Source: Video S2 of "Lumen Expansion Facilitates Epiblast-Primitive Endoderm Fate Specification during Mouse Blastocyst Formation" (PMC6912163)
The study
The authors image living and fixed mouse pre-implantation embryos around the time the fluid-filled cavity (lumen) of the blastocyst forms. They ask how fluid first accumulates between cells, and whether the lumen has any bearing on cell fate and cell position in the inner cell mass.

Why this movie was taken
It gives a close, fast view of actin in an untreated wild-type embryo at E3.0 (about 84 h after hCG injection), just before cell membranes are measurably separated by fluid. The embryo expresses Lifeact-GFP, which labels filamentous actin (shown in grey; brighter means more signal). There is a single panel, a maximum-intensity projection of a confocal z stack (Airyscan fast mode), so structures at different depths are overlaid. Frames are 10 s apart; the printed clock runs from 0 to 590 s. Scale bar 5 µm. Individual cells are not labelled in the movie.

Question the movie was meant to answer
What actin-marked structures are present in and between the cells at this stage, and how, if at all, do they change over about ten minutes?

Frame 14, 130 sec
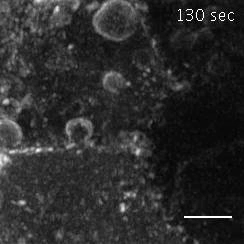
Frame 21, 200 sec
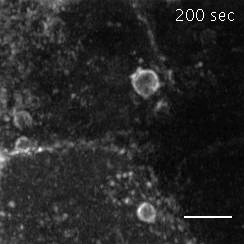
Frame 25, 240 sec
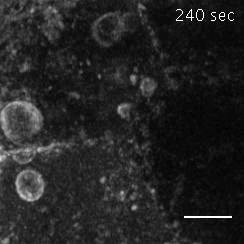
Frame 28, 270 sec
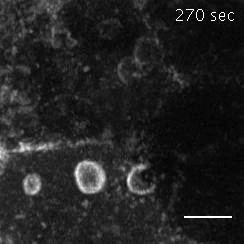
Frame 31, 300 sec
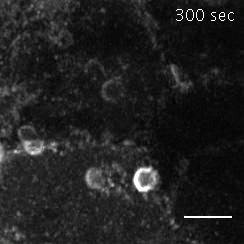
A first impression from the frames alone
The open, contact-based compartments may be inverse blebs, with intercellular fluid bulging into a cell, rather than vacuoles made inside it. Seen: several profiles are round, open on a contact or cell margin, first detected near full size, brighten at nearly constant width, then retract toward the open side within tens of seconds. Known: this order (membrane expands without actin, cortex assembles, contraction retracts it) is the life cycle of a bleb, and inward blebs driven by luminal fluid are described in other lumen-forming tissue and, as I recall, in later mouse blastocyst work. Inference: closed rings could be inverse blebs from a contact face lying across the viewing axis. This would reverse the meaning, because fluid would come from between the cells and be pumped back, not secreted. The movie cannot separate the two, since Lifeact does not show the membrane before coating.

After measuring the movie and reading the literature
Fluid pockets at embryo contacts: already-known inverse blebs?
In an early mouse embryo, round actin-coated pockets show up at or near full size within one ten-second frame and then shrink, four of six measurable open ones toward a fixed mouth, which fits fluid pushed in from between cells as well as fused secretory vesicles, and a 2024 paper already describes such inward bulges at this stage.

First, what could not be tested: no movie has a membrane marker with extracellular dye, none is fast enough to show filling, and the decisive difference between an inverse bleb and a fused vesicle lies before actin coats it. Where the fluid comes from is therefore untested.

What is seen: just before the cavity opens, the embryo is full of round actin-coated pockets. In 13 of 13 hand-picked events the first fitted diameter was the largest (2.3-5.4 µm) and all later shrank. The rim clearly brightened in 8 of 13; three were at or near peak at once. Brightening at constant width, as the first reader put it, held in only 4 of 13, and 6 of 13 shrank already by the second frame. Of six open pockets with an assigned mouth, four kept it steadier than the tip (270-310 s: 0.1 against 1.15 µm). One (370 s) shrank almost evenly, and the 130 s hood failed the numerical test although it visibly collapses onto the contact. Hoods bulge to both sides of one contact. Bleaching is smooth and no frame is repeated. Under ouabain, 9 of 9 rings start at their largest size and shrink, and 7 of 9 brighten. In a fixed stack, 3 of 5 rings join a contact, one is ambiguous and one does not.

What is inferred: this fits inverse blebs, fluid between cells bulging in and being pressed back. It equally fits large secretory vesicles, fused, then coated and squeezed, as known in lung cells. A search for a dark disc before coating gave a group value inside the null, but three of 13 sites were darker than usual, and the projection can hide holes. It decides nothing.

The source paper pictures a hood collapsing within 60 s (Figure 1C) and calls it vesicle secretion. Keyword searches found no bleb reading there; its Figure S3 page and Figures 2-7 were not opened. The idea itself is published: Schliffka et al. 2024, 'Inverse blebs operate as hydraulic pumps during mouse blastocyst formation', seen only as a reference. The nearest paper I opened models inverse blebs in vessels and Schlemm's canal.

I put inverse blebs at about 70% for open contact pockets, mostly because of that later title, coated secretory vesicles at about 25% and outward blebs at about 5%. From these pixels alone the first two are about even. The suggestion is reasonable and would change how the movie is read, but it is already known. Extracellular dye plus a membrane marker at one second or faster would decide it.

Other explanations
1. Large secretory vacuoles that fuse, then get coated and squeezed (the authors' reading), about 25%. For: the same sequence is known for lung lamellar bodies (actin coat 7.4 s, myosin 15.5 s after fusion); Brefeldin A reduces lumen volume, which is indirect. Test for a dark disc in the three frames before coating: median contrast -0.09, -0.09, -0.01, inside the same-place range over all frames (-0.13 to 0.28). But 3 of 13 sites were darker in the last frame before coating than their own usual value by more than 0.1: 130 s hood -0.27 vs 0.01, R50 -0.20 vs 0.09, P340 -0.17 vs -0.04. That could be an uncoated vacuole or an uncoated bleb; the first is also biased by the contact line and the second by the dark margin. The test has no positive control and a projection hides holes, so it excludes nothing.
2. Outward blebs of a neighbour pushing in, about 5%. Lifeact cannot say which cell owns the coat. A dark interior speaks against it unless the neighbour is dim.
3. Artefact of bleaching, splicing or focus, below 1%: checks, and the behaviour recurs in a second embryo.
Closed rings as face-on pockets: not testable in one projection.

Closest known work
Nearest paper that I opened: PMC9944300 (keyword passages), a model of inverse blebs and giant vacuoles. It describes pressure-driven invagination followed by an actomyosin cortex, in vessels and Schlemm's canal. Same mechanism, different tissue; no E3.0 embryo.
Nearest of all, not opened: Schliffka et al. 2024, Nat Cell Biol 26:1669, 'Inverse blebs operate as hydraulic pumps during mouse blastocyst formation'. Not found in PMC searches; title confirmed in the reference list of PMC13571819 (keyword passages), which cites it with Ryan 2019. By title the same tissue, stage and idea.
PMC4359923 (keyword passages): contracting actin coats on fused vesicles; same look, opposite source of fluid.
PMC8096435 (keyword passages): fluid-filled vacuoles in single-celled mouse embryos, so true vacuoles are possible.
PMC10656516 and PMC10903447 (keywords), hydraulic fracturing and lumen pressure: no bleb passage. PMC11604877, follicle hydraulics: no match. PMC8445475: not opened.
Left as new: at most the explicit re-reading of this movie, and the 2024 paper may already contain it.

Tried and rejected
Dark-disc test before coating: group median inside the null, but 3 of 13 sites darker than their own null; no positive control, so not used either way. First ring fit with wide search drifted to neighbours and capped large radii, replaced by a check. Numerical mouth test of the 130 s hood: came out against, probably because of the contact line; reported, not counted as support. Closed rings as face-on blebs: not decidable.

